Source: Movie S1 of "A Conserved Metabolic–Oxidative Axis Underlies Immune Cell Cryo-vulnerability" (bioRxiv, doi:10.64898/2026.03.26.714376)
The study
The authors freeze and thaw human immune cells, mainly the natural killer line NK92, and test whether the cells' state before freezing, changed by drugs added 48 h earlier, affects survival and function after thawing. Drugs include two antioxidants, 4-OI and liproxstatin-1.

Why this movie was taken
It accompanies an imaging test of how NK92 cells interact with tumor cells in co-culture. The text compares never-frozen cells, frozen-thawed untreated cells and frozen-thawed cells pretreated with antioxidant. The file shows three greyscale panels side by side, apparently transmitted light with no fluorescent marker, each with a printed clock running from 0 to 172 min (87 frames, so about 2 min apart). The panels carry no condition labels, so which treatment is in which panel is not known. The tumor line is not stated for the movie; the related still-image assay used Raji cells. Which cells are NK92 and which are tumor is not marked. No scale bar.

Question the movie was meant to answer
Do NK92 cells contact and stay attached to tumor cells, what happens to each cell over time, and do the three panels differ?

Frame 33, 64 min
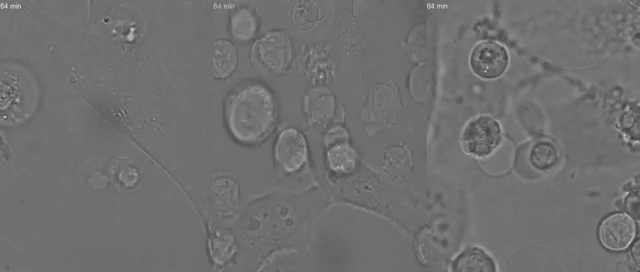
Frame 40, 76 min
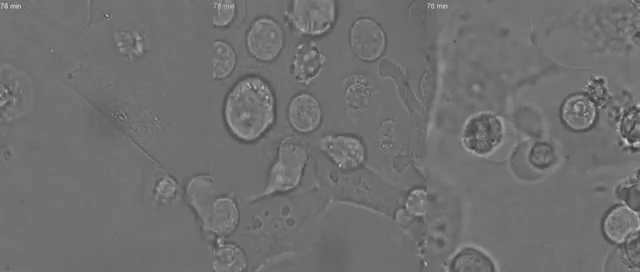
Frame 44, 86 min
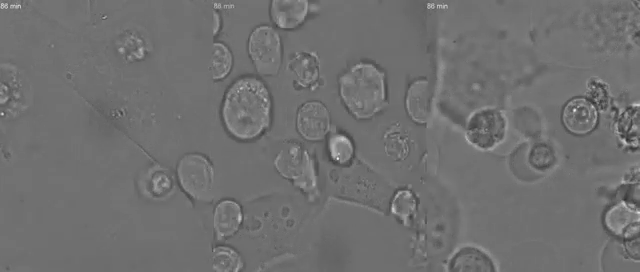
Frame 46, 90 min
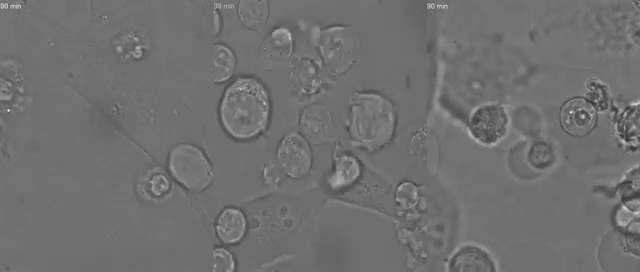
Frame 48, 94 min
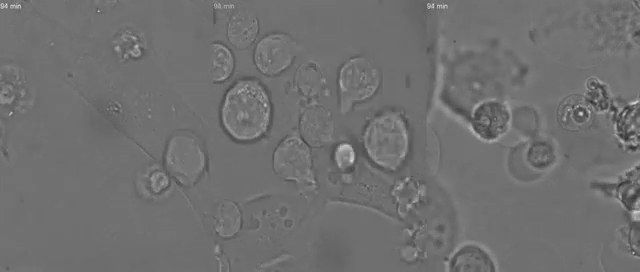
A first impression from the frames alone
The round cell's persistent anchor sits on the target's nucleolus position, which turns into a dark angular patch. Until about frame 30 the surviving target shows a clear ring-like nucleolus. From frame 32 a darker, angular patch lies at nearly the same place, at the foot of the tethered cell. It is still seen there in frames 37, 40, 42, 47, 50 and 62 while the cell above swings and contracts. The notes describe a stable base but not that it coincides with the nuclear region. Inference: the cell may be pressing on or pulling the stiff nucleus, or a dense adhesive foot may sit over it. It also means the target's survival rests on its outline and attachment, because its nucleoli are largely hidden after this. A shadow at the foot of a tall cell is a strong alternative.

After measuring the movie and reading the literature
Dark patch is the nucleolus, intermittently covered
In the one tumor cell examined, the dark angular patch under the attached round cell is best read as the cell's own nucleolus, clipped and shaded by the round cell's edge, because the nucleolar ring is seen again in three later frames when that cell moves aside.

Neither pressure on the nucleus nor the nature of the foot can be tested here: there is no nuclear dye, depth series or force readout, and this is one target cell in one movie.

What can be tested is whether the nucleolus turned into a dark patch. Before contact the target shows three nucleolus-like bodies: a large ring (N1), a fainter one above right (N2) and a small one below (N3). In frames 31-39 N1 looks dark, clipped and angular, as the first reader said. But the change is not lasting. N1's match to its earlier ring falls from 0.71-0.78 to 0.13-0.47 in 9 of 9 patch frames, then returns to 0.73-0.78 in frames 40, 43 and 44, against a chance maximum of 0.41. These are 3 of 4 later sampled frames where the round cell stands at least 13 px away; the fourth, frame 47, reaches 0.61. Copied video blocks do not explain it.

The shading follows the round cell. N1's maximum darkness correlates with distance to it at -0.75, while uncovered N3 gives 0.03. In a seed-free recheck, the side facing the cell follows distance (-0.62) more than the far side (-0.41). The rim elsewhere is deep enough to add this darkness. Only 3 of 9 patch frames are much darker than baseline, so clipping of the ring explains much of the angular look.

Some measurements go the other way. Whole-ring match against distance in frames 31-53 is weak (0.23, p=0.28), though about six frames have failed tracks. Frame 42 is dark at 11 px. N3 loses its match from about frame 28 without being covered, so the nucleus or focus also changed. N1's y position correlates with the round cell's (0.42-0.51), and N3's x with the cell's x (0.55-0.58). N1-N3 spacing is 18.4-19.7 px in frames 17-25 and 16.1-17.9 px in uncovered frames 40, 43 and 44. A small nuclear displacement is therefore possible, but whole-target movement explains it equally well, and it would not itself make the patch.

The best reading, at about 85%, is a persisting nucleolus seen through overlap. The persistent dense foot is contradicted in the three clear frames. Identity as nucleoli is inferred from appearance, consistent with label-free work.

The paper uses the movie only for adhesion; Figure 3G shows round Raji cells, and Figures 4, S3 and S4 do not show this co-culture. Nuclear indentation by a cell's own invadopodia is the nearest opened precedent. Nothing new is established.

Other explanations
1. Pressing on or pulling the nucleus (about 8%). For: a 4-5 px nuclear shift in frames 23-31 after the cell settles at 22; N1-N3 spacing 18.4-19.7 px in frames 17-25, then 17.0, 16.1 and 17.9 px in uncovered frames 40, 43 and 44, where occlusion cannot explain it; N1 y correlates with round-cell y (0.42-0.51) and N3 x with round-cell x (0.55-0.58). Against: frame-to-frame x steps of N1 and the round cell do not go together (-0.35, p=0.09); N3 is a weak match by then, with whole-pixel positions; granules and the target's edge also move. Not excluded, but it would not by itself make the patch.
2. Dense adhesive foot over N1 (about 3%). For: bright lobes reach N1 in frames 34-37. Against: ring recovery in frames 40, 43 and 44. A brief foot in other frames is not excluded.
3. Nuclear change or focus drift as the main cause (about 3%). For: N3 fades without cover. Against: N1's ring returns while N3 stays faded.
4. Pure shadow or compression alone (about 1%). Against: N1's lower outline matches 0.57-0.81 in frames 31-39 (no null was run for the half-template); no copied blocks.

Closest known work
Nearest opened: PMC4377574 (passages): melanoma invadopodia indent the same cell's nucleus by 400-500 nm. Same: an adhesion structure pressing on a nucleus. Differs: same cell, electron microscopy and TIRF, and indentation shown; here it is untested.
PMC6679011 (opened, passages): nucleoli of live HeLa cells seen label-free as rounded dense bodies. Same: supports identifying the rings. Differs: tomography, no second cell.
PMC8039384 (opened, one passage): leukocyte nucleus in transmigration, not the target's.
PMC9184626 and PMC3945532 (search abstracts only): synapse forces and NK contact dynamics, no target nucleus in the abstracts.
What is left as new: nothing established. No paper on anchors preferring the target's nucleus appeared in seven searches, but this movie does not show such a preference.

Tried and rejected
Automatic centroid tracker drifted to the rim (N1) and target edge (N3); discarded. The earlier claim that N1-N3 spacing recovers by frame 49 (18.9 px, hand-seeded) is withdrawn: seed-free tracking gives 16.6 px. The earlier dismissal of the spacing change as occlusion bias is withdrawn for frames 40, 43 and 44. The earlier word 'unchanged' for the nucleolus is withdrawn because N3 changes. Seed-free tracking itself failed or looks lost in about six of 23 frames from 31. Neighbouring ring M1 was not used as a focus control because of near-constant, compression-like values.

